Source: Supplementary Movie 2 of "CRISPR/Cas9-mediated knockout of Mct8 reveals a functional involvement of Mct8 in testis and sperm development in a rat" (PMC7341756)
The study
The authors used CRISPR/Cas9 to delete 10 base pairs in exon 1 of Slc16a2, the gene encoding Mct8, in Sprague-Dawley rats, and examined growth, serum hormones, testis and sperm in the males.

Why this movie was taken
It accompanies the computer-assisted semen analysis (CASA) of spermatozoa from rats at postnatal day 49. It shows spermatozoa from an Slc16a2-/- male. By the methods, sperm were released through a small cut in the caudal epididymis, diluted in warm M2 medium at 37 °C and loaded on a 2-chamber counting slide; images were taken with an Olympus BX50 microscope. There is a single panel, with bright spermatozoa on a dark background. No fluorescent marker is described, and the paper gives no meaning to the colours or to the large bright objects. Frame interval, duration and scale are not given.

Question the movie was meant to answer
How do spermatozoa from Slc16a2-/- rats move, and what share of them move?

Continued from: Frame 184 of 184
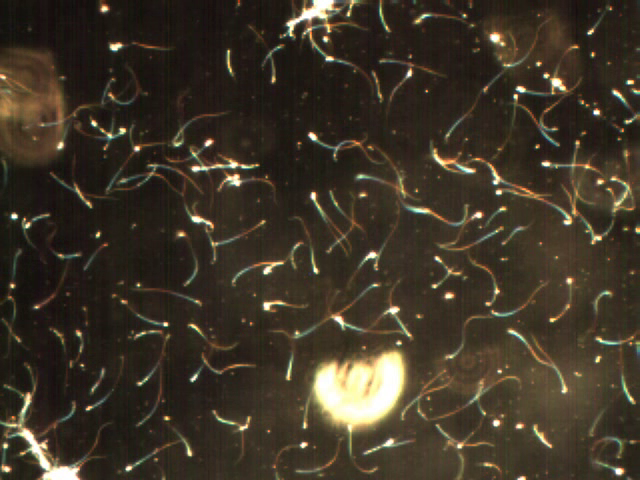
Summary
A rat sperm swims when ATP-driven dyneins slide the microtubules of its axoneme and send bends along the flagellum. In this Slc16a2-/- sample, most flagella never visibly beat: many, including a long S-shaped tail, keep the same place and shape from frame 1 to 184. A scattered minority of about twenty cells beats throughout, in two ways. Three circle in place with a constant curve in the thick front and a beating rear: one right of centre turns once in a little over fifty frames, with a tail beat about every seven, and two on the left turn once in about 131 and 148 frames. Ten or more others travel slowly, the clearest by about half to one and a half visible body lengths over the movie, often with heads that flash as if tilting or rolling. They include a sperm that emerges from beside the left-edge object (frames 42-184), one that leaves the still arcs, turns near frames 91-100 and meets the circling cell at 183, and one that swims to the right edge by 87. Frame intervals are unknown, so these are not speeds or beat frequencies.

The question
The movie answers for this field: few cells move, and those that do progress slowly or circle. By tail length about one sixth of the visible flagellum is moving, which fits about twenty active cells among a hundred or more. In the companion wild-type movie the field holds about three times as much visible tail and nearly all of it is rearranged between frames; tails that stay put make up at most about a quarter to a third there, against about four fifths here. The contrast therefore fits reduced motility in the mutant, and fewer sperm, though the suspensions may differ in dilution. One field per genotype cannot give the animals' motile share or prove that Mct8 loss is the cause, and speeds cannot be compared. That needs CASA counts and replicate animals.

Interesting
1. The three circlers keep one front curve, two turning counterclockwise and one clockwise, and their brightness stays steady, while travelling sperm flash. In mouse sperm, rolling straightens the path of an asymmetric beat, and cells that do not roll circle in a direction set by which cheek faces the viewer (PMC4354980). Failure to roll, perhaps by contact with the glass, could explain circling here. I am confident of the circling and less so of its cause. High-speed imaging of head orientation in deeper, non-stick chambers would test it.

2. Beating and motionless sperm lie side by side, even in one tangle (frame 129), so local medium alone is an unlikely explanation. Still cells may be immature, dead, unactivated or stuck. I am fairly sure of the mixture. Viability staining, ATP assays, and bicarbonate or cAMP stimulation could separate these causes.

3. Mice lacking MCT8, MCT10 or both are reported fertile, perhaps because other transporters compensate (PMC4220729). If the low motility is a real effect, rats may depend more on Mct8, or mutant males may simply mature later. Older littermates of both genotypes would separate delay from a lasting defect.

